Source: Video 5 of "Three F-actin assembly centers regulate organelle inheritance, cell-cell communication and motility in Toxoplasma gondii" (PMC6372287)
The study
The authors combine a fluorescent F-actin probe with disruption of the parasite's three formins (actin nucleators) and of other proteins, to ask where actin filaments form in Toxoplasma gondii tachyzoites and what they do inside host cells and during egress, gliding and invasion.

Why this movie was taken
It is one of several live recordings of the F-actin probe in parasites. Here an extracellular parasite, outside any host cell, lies on gelatin-coated glass in extracellular buffer, used as the stimulus instead of the drug BIPPO used in other movies. The text indicates wild-type (RH) parasites, though the caption does not name the strain. Green is Cb-GFPTy, an actin chromobody fused to GFP that binds F-actin; unbound probe may also give diffuse signal. Single panel, widefield inverted microscope, 100x oil objective. The methods give 25 frames per second, but many frames in the file are repeats, so real timing is uncertain; no clock or scale bar is visible.

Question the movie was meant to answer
How is the F-actin probe distributed in an extracellular parasite, does this change with time, and how does any change relate to whether the parasite moves?

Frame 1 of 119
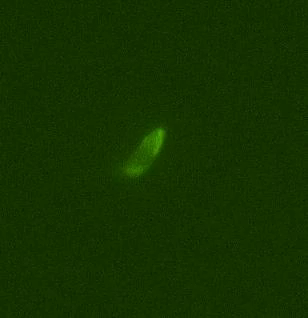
A single Toxoplasma tachyzoite, a crescent-shaped cell outside any host, lies on gelatin-coated glass, where gliding depends on its own motor. From other work, formin 1 nucleates actin filaments at the preconoidal rings of the apical tip (PMC10125020). Myosin A, held beneath the plasma membrane, drives them rearward, and a connector protein, GAC, links them to secreted adhesins, so rearward flow pushes the parasite forward. When wild-type parasites are stimulated with calcium ionophore, chromobody collects at the basal end (PMC9436145, PMC13387612). Formin 2 makes a separate pool close to the apicoplast, ahead of the nucleus, and formin 3 is placed at the residual body and basal end (PMC6688858). The experiment asks whether extracellular buffer alone redistributes F-actin, and whether that coincides with movement.

At the start, the chromobody already marks an uneven distribution. Signal is strong in the tapered half, especially along one flank up to the tip, and a second concentration sits near the blunter pole, with a dimmer region between them that could hold the nucleus. No marker says which pole is apical. The usual shape rule favours the tapered one, but in the study's BIPPO-treated parasite the pole that gains basal F-actin is also the narrower one, so shape alone is not safe here. The flank signal could be cortical F-actin, though cell curvature and out-of-focus light could also produce it, and unbound probe probably adds to the diffuse signal. One frame cannot show whether actin is flowing or the parasite is gliding.

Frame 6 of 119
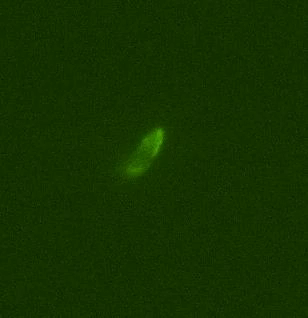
The tachyzoite has not started gliding. Both poles stay essentially in place on the gelatin, and the tapered end shifts by only a sliver of the cell's width, which could be a slight rock or bend of a tethered cell. The chromobody keeps its two-ended pattern, strong along one flank up to the tapered tip and again at the blunter pole, so this uneven F-actin distribution can exist without forward travel.

The flank signal looks slightly narrower and the patch at the blunt pole a little more arc-shaped, but a small tilt or focus change would do the same, so this is not evidence of actin flow. If myosin A is already moving filaments rearward, that force is not yet producing displacement. Probably the filaments are not yet coupled to the surface through adhesins, or the motor is not yet engaged, but the probe cannot tell these apart.

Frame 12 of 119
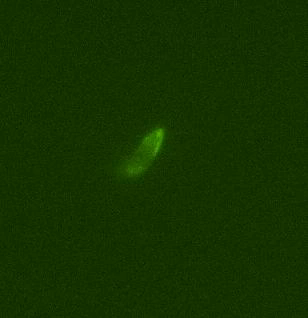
The tachyzoite is still not gliding: both poles hold their places on the gelatin, so the extracellular buffer has not yet produced net travel. The chromobody stays concentrated along one flank up to the tapered tip. The patch near the blunt pole is weaker and more diffuse, and the compact arc seen earlier has broken into a faint, mottled zone.

The fading could mean that some F-actin near the blunt pole is disassembling or spreading. Toxoplasma filaments are known from other work to be short and to turn over quickly. The whole cell has dimmed by about 6%, however, so bleaching accounts for part of it, and the blurred halo around that pole makes a slight lift out of focus at least as likely, because the flank and tip stay sharp. Nothing is yet accumulating clearly at either pole. The persistent flank signal makes cortical F-actin there somewhat more plausible, though a cell lying still would also keep a curvature effect.

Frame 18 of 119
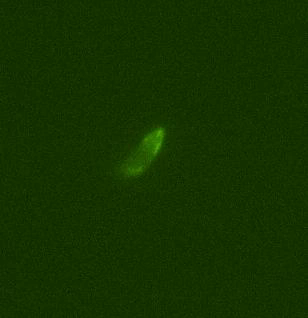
The tachyzoite is still resting on the gelatin without gliding, with both poles where they were. Its chromobody signal at the blunt pole has regained a compact arc along the cell edge, while the middle of the body remains dim. The arc is back in shape but the signal in that end has not recovered, so a rocking end passing through focus explains the return better than new filament assembly, and slow loss or bleaching can continue underneath.

The arc follows the cell's outline, so it may reflect a cortical pool more than free probe in the cytoplasm, which should fill the pole more evenly. The flank signal persists up to the tapered tip but looks more broken, with no patch that can be followed toward either pole. The parasite therefore keeps chromobody signal at both ends while stationary, and this pattern is not a sign that it is moving.

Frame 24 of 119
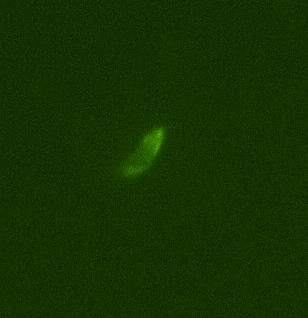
The tachyzoite changes posture without gliding: its tapered tip stays put while the blunt end shifts slightly outward, by about 1–2% of body length, and the body bows into a more pronounced crescent. The parasite has either flexed or rolled a little about its long axis, turning its natural curve into profile. From other work, a spiral of subpellicular microtubules helps hold that curved shape, and the actin-myosin motor can twist or rock a parasite that is poorly attached. Motor activity is therefore possible here, but passive rocking on the gelatin would look similar.

The chromobody's broken flank streak has softened into a broader signal across the tapered half, and the arc at the blunt pole has become a more diffuse band. Because both changed together with posture, a new view of the same F-actin, or a focus shift, is likelier than new assembly. Neither pool clearly grows at the other's expense, so there is no sign of net transfer in either direction.

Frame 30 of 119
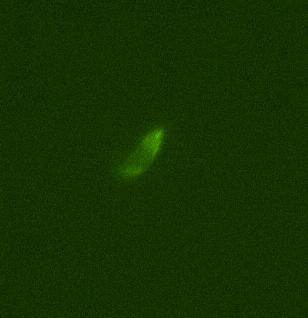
The whole tachyzoite has slipped back a little, toward its blunt pole, by about 2% of its length. Both ends share the shift, so this is no longer one end swinging about a fixed tip. The bow of the body is a little shallower than before. From other work, poorly directed actin flow can move a parasite back and forth, as in patch or pendulum gliding (PMC11631758), but a displacement this small could equally be passive rocking, a tilt or stage movement.

The chromobody signal is most concentrated just behind the tapered tip and spreads into that half, with a less distinct flank streak; the band at the blunt pole persists but is smoother. The concentration near the tip is modest, and a roll could bring the same pool into better view. The two ends keep about the same balance of signal, so F-actin is not yet visibly delivered to either pole.

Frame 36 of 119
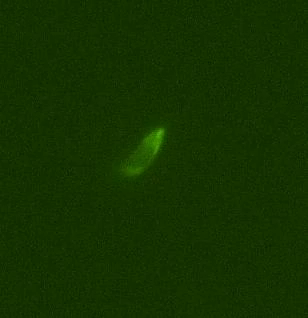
The tachyzoite returns to where it lay before. Both poles move back together by about 2% of body length, which reverses the small slip, so the cell makes a brief back-and-forth excursion along its axis and not a swing about a fixed attachment. No net travel results. A weakly engaged motor could produce such a movement, but passive rocking or a jolt of the stage needs no motor at all.

As the position returns, the chromobody again forms a narrow streak at the tapered tip and along the convex flank, and the blunt-pole signal tightens into a compact patch. The flank streak's return suggests that its earlier softening was a change of view or focus and not filament loss, and is consistent with a lasting cortical F-actin pool. Both ends sharpen together, with no patch seen travelling between them, so transfer of F-actin from one pole to the other remains unsupported.

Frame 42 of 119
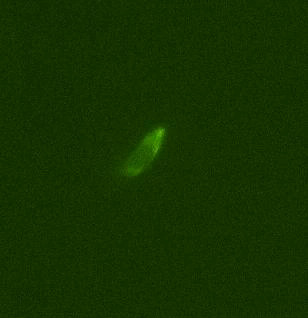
The tachyzoite is not gliding, but its posture keeps relaxing: the concave side has filled out and the body looks straighter and more evenly wide, with both poles close to where they began. A curved, fairly stiff cell looks straighter when it rolls about its long axis, so a small roll explains this better than traction. The roll could be passive, or a weak twist from myosin A acting on filaments that are poorly coupled to the gelatin.

The chromobody stays strongest at the tapered tip and along the convex flank, where the streak now looks wider and mottled, and the patch at the blunt pole remains compact. That end has slowly faded by about a sixth since the start, somewhat more than the cell as a whole, so it is not gaining F-actin. With no signal seen moving along the flank, the source of either pool, whether local assembly or earlier transport, remains open.

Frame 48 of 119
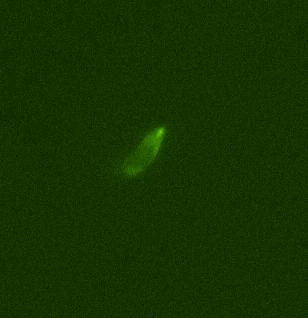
The tachyzoite begins to concentrate chromobody in a compact spot just inside its tapered pole, the first clear redistribution since it settled in the extracellular buffer, and it does so without gliding. The flank streak has faded into an even glow over the adjacent half, and the patch at the blunt pole is softer and dimmer.

What the spot means depends on which pole this is. Stimulated wild-type parasites are known to build such a concentration at the basal end (PMC9436145, PMC13387612), and in the study's egress recording similar compact spots ride at the trailing pole of moving parasites. On that comparison this is probably the start of basal accumulation, with filaments delivered by the motor. If the tapered pole is instead apical, formin 1 could be assembling actin there. A small roll could also bring the pool into sharper focus, and the tip looks more pinched on one side, so whether the spot lasts matters.

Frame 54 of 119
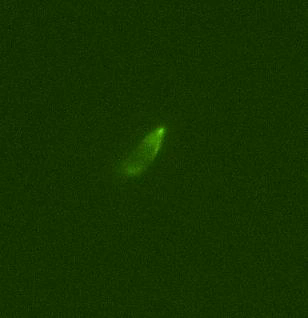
The tachyzoite keeps its compact chromobody spot at the tapered pole, slightly brighter and a little closer to the cell's end, and still does not glide. Because the spot has lasted while the streak along the convex flank has returned, the two signals do not simply trade places as the cell rolls. That weakens the idea that a roll alone made the spot and favours a real F-actin pool. It is probably basal if this parasite behaves like other stimulated wild-type parasites, and apical if shape is the better guide.

The rest of the body is dimmer along its concave side, so the tapered half stands out by contrast, while the patch at the blunt pole has tightened slightly. A small tilt or bleaching could explain that dimming, but withdrawal of probe from the body into the spot would look the same. No signal is seen travelling along the flank. A growing polar pool is therefore not enough, so far, to start gliding.

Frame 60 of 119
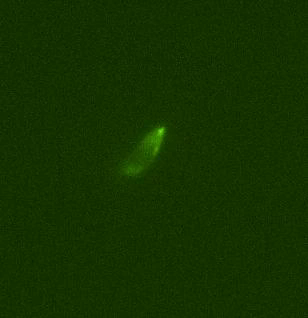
The tachyzoite still does not glide, while its compact chromobody spot stays just inside the tapered pole and edges up in brightness. The spot has now persisted through several small changes of posture, which strengthens the case for a real polar F-actin pool. It could be fed by filaments arriving from the rest of the cortex or by assembly on the spot; a signal this steady does not separate them.

Along the convex flank, the streak has become less continuous, leaving a brighter patch partway down the body with a weaker stretch between it and the spot. The patch could be F-actin carried along the cortex by myosin A, in either direction relative to the spot, but the flank was already bright there, so uneven fading or a slight roll is at least as likely. The signal at the blunt pole remains soft and does not grow, so nothing is visibly arriving there.

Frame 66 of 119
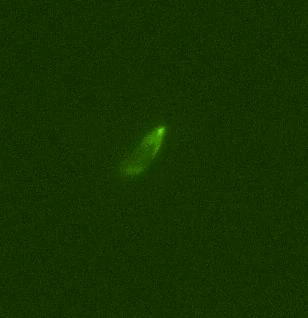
The tachyzoite's polar chromobody spot persists and strengthens slightly, without gliding. The tapered end has crept outward by about 2–3% of body length since the spot began to form, while the blunt end has hardly moved. The cell may be lengthening or turning slightly into the plane, although a brightening spot can also make the edge look farther out. The brighter patch on the convex flank has not stayed together: it has thinned into a finer, mottled streak. Cargo carried as one packet of filaments should have remained recognisable, though dispersal during transport, turnover or a slight roll could each thin it.

Behind the spot, signal fills the adjacent half and drops off around mid-body, where the cell stays dim. The nucleus probably occupies part of that dim zone, and some of the signal on either side of it could belong to the formin 2 pool beside the apicoplast, but no organelle marker tests this. The blunt-pole signal is broader and softer without gaining intensity.

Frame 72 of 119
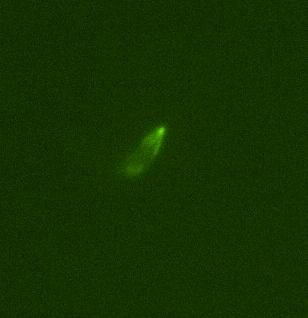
The tachyzoite keeps its F-actin arrangement and the extracellular buffer has still not set off gliding. The chromobody spot at the tapered pole is slightly rounder and stands out more, partly because the flank nearest mid-body is losing signal. The bright part of that half is drawing closer to the spot, which is what filaments gathering toward this pole would do, although fading of the farther flank alone would look similar.

The streak on the convex flank is smoother, and the blunt-pole signal has drawn back from a broad band into a rounder patch. Both ends tightened together, as they did once before, so a small change in tilt or focus probably adds to the change of shape. It does not explain the steady strengthening of one pole only. No discrete filament is seen moving between the poles.

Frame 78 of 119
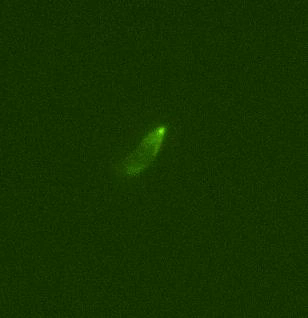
The tachyzoite's polar F-actin pool takes a clear step up, and the cell still shows no gliding stroke. The chromobody spot at the tapered pole is about 10% brighter at its peak and more compact, while the blunt end loses about 9% of its signal. The spot brightens as the rest dims, so sharper rendering of the whole image does not explain the change; a tilt that favours one end still could. Probe, and perhaps filaments, are probably being gathered from the body into this pole.

The streak on the convex flank has softened into an even edge, and the blunt-pole signal has spread from a rounded patch into a mottled band. If the tapered pole is basal, this is the delivery that the rearward-flow model predicts, and it is happening without clear traction. If it is apical, local assembly is outrunning export. The blunt end has also shifted slightly toward the tapered pole, by 1–2% of body length, a hint that the cell is beginning to creep.

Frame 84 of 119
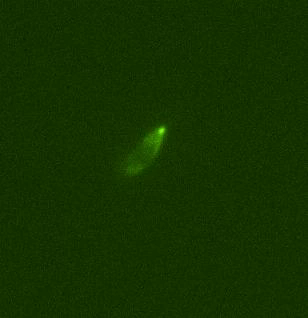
The tachyzoite's polar F-actin pool is the part that stands out most now, and the cell still does not glide clearly. The chromobody spot at the tapered pole is fuller and slightly brighter, while the rest of the body looks softer. A real gain at this pole becomes more plausible. Filaments delivered along the cortex and retained, or filaments assembled in place, would look the same. A small tilt that brings one end into focus as the other leaves it remains an alternative, though it would have to progress steadily.

The blunt-pole band has drawn into a soft, dim patch and the mid-body is faint, so F-actin is not building up there. The imbalance between the poles is growing. If the spot is basal, as in other stimulated wild-type parasites, rearward flow is running ahead of locomotion, which would mean filaments are moved but not firmly coupled to the gelatin. If it is apical, export is lagging behind assembly. The probe cannot separate these.

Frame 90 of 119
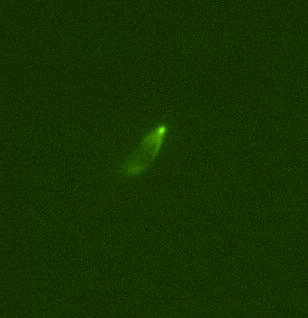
The tachyzoite keeps loading its tapered pole with chromobody: the spot's peak is about 7% brighter again, so the pool is still growing and has not reached a plateau. The cell's total signal does not rise with it to the same degree, which fits a shift of probe within the cell better than a general brightening. Delivery from the cortex or local assembly could each supply it.

Behind the spot, the concave side looks slightly more hollow and the adjacent half narrower. This resembles the earlier small rolls, but both poles now lie a little farther along the axis than when the spot first appeared, by a few percent of body length, so the cell is no longer strictly in place. The blunt-pole signal remains a soft, dim band and does not gain, so accumulation stays one-sided.

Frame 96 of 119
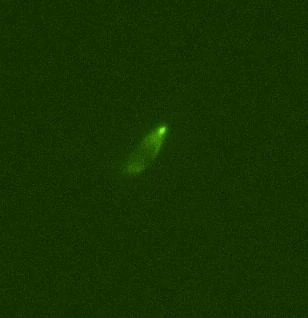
The tachyzoite's polar F-actin pool holds its brightness, but the cell itself shifts. Both poles move toward the tapered end by about 1% of body length in this step. Taken together since the spot formed, the displacement is about 4% and lies close to the cell's long axis. That direction suits a slow creep more than random rocking, but stage drift is not excluded because nothing fixed is visible beside the cell. If it is motility, it is far smaller than a gliding stroke.

The body looks slimmer and straighter as the convex flank flattens, and the flank streak is shorter, so a small roll may contribute. The spot is stretched along the cell axis, and the blunt-pole band has drawn into a rounder patch without brightening. A cell gliding normally leads with its apical end, so active creep toward the spot would favour an apical spot; accumulation at one pole after a stimulus favours a basal one. The movie does not settle it.

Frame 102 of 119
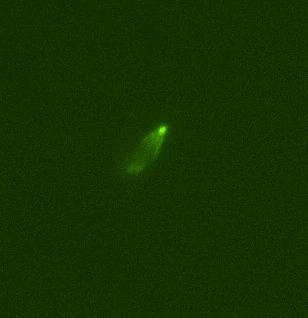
The tachyzoite's polar F-actin pool is filling out again while the cell creeps only slightly. The chromobody spot at the tapered pole has become rounder and broader and is set off more sharply from the body, where the signal is weaker. This continues a rise seen over many images, and a sustained rise is hard to blame on flicker. The brightest points of the spot have now reached the top of the display range, so any further gain at its centre would be under-reported. A pole tilting gradually into focus would also brighten the spot, and broaden it if slightly defocused.

Behind the spot, faint signal runs along both sides of the adjacent half, consistent with cortical F-actin seen edge-on, though no discrete filaments are resolved. The blunt-pole patch is smoother and dimmer, having lost about a third of its starting signal. The accumulation is one-sided, as in basal loading of stimulated parasites, but the pole's identity is unmarked.

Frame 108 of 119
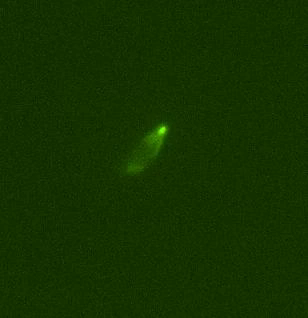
The tachyzoite's polar F-actin pool is still gaining, though slowly. The chromobody spot at the tapered pole has about the same peak, which is limited by the display range, but covers slightly more area. It stretches back along the cell axis again, so its rounder form in the last note was probably partly a matter of focus or tilt. Both poles stay close to where they were in the last note, so there is no gliding stroke.

The faint lines along both sides of the adjacent half have merged into a diffuse glow that ends ahead of a dim mid-body, so the earlier reading of them as cortical F-actin is weakened. The glow could be F-actin feeding the spot, or simply unbound probe. The patch at the blunt pole is slightly more distinct in shape but not brighter overall, and it has tightened and loosened like this before. No signal is seen travelling between the poles, so the route of accumulation remains open.

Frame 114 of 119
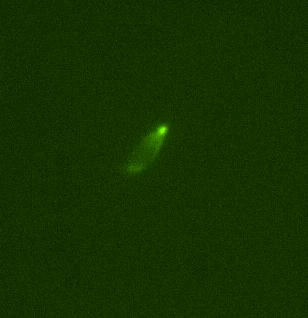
The tachyzoite ends this interval with F-actin signal strongly concentrated at one pole and no clear gliding. The chromobody spot at the tapered pole is slightly broader and holds its peak, which sits at the display limit, so a true plateau cannot be claimed. The end carrying the spot now holds nearly 40% of the cell's signal, against about a fifth at the start, while the blunt end has lost about a third of its own. That loss exceeds the cell's overall fading of about 16%, so redistribution toward one pole fits better than bleaching alone, although a steady tilt could add to it.

Both poles have moved toward the tapered end by about 5% of body length since the spot formed. This is either a very slow creep or drift.

Extracellular buffer has therefore been accompanied by polar accumulation without effective travel. Other stimulated wild-type parasites load the basal pole, so this is probably basal F-actin delivered by the motor before locomotion. If the tapered pole is apical, it is local assembly that has not been exported. The probe reports neither motor engagement nor adhesin coupling.

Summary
In Toxoplasma tachyzoites, formin 1 nucleates actin at the apical tip and myosin A drives filaments rearward; stimulated wild-type parasites collect chromobody at the basal pole (PMC9436145, PMC13387612). Here the parasite loaded F-actin probe into one pole without clear gliding. The file holds only 20 distinct images, each held for about six frames, so only order is reliable, not seconds.

At frame 1, chromobody marked the tapered half, one flank and the blunt pole. Around 24–36 the cell bowed, slipped about 2% of its length toward the blunt pole and returned, both poles together. A compact spot appeared just inside the tapered pole at 48 and kept brightening to the end (peak about 70% above frame 42, under-reported from 102 because the display limit is reached). The blunt end dimmed from early on and lost about a third of its signal, against 16% for the whole cell. No discrete signal was seen travelling between poles.

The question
F-actin probe is uneven from the start, and its balance shifts to one pole: the end carrying the spot holds about 20% of the signal at frame 1 and 38% at 114. The change is gradual and happens without a gliding stroke, so polar accumulation does not require, and did not immediately cause, effective movement. Between 42 and 114 both poles move toward the tapered end by about 5% of body length, close to the long axis; slow creep, roll or stage drift are all possible.

Which pole gains is not marked. Basal accumulation is probable, because the study's BIPPO-treated parasite shows a similar spot at its narrower, basal pole, and in its egress recording such spots ride at the trailing end. The tapered shape, and active creep toward the spot if that is what it is, would instead favour an apical pool built by formin 1. One cell with no moving phase cannot show whether accumulation causes gliding.

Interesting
First, one pole gains while the opposite end and mid-body lose more than general fading explains (42 to 114). Probe, and perhaps filaments, may be drawn into the spot. Confidence is moderate for redistribution, low for the route; tilt could add to it. Z-stacks with a cytoplasmic reference, and myosin A- or formin 1-depleted parasites, would separate delivery from local assembly.

Second, the pole's identity decides the biology: basal loading means flow without traction, apical loading means assembly without export. Confidence that it is basal is moderate to low. A conoid or apical-cap marker in the same recording would settle it.

Third, the cell creeps slightly toward the spot after it forms (about 48 to 114), the tapered end appearing to lead the blunt end. Confidence is moderate for the shift, low for motility, since the brightening spot can push its edge outward. Fixed fiducial beads and longer recordings would rule out drift, and show whether gliding follows and which end leads.

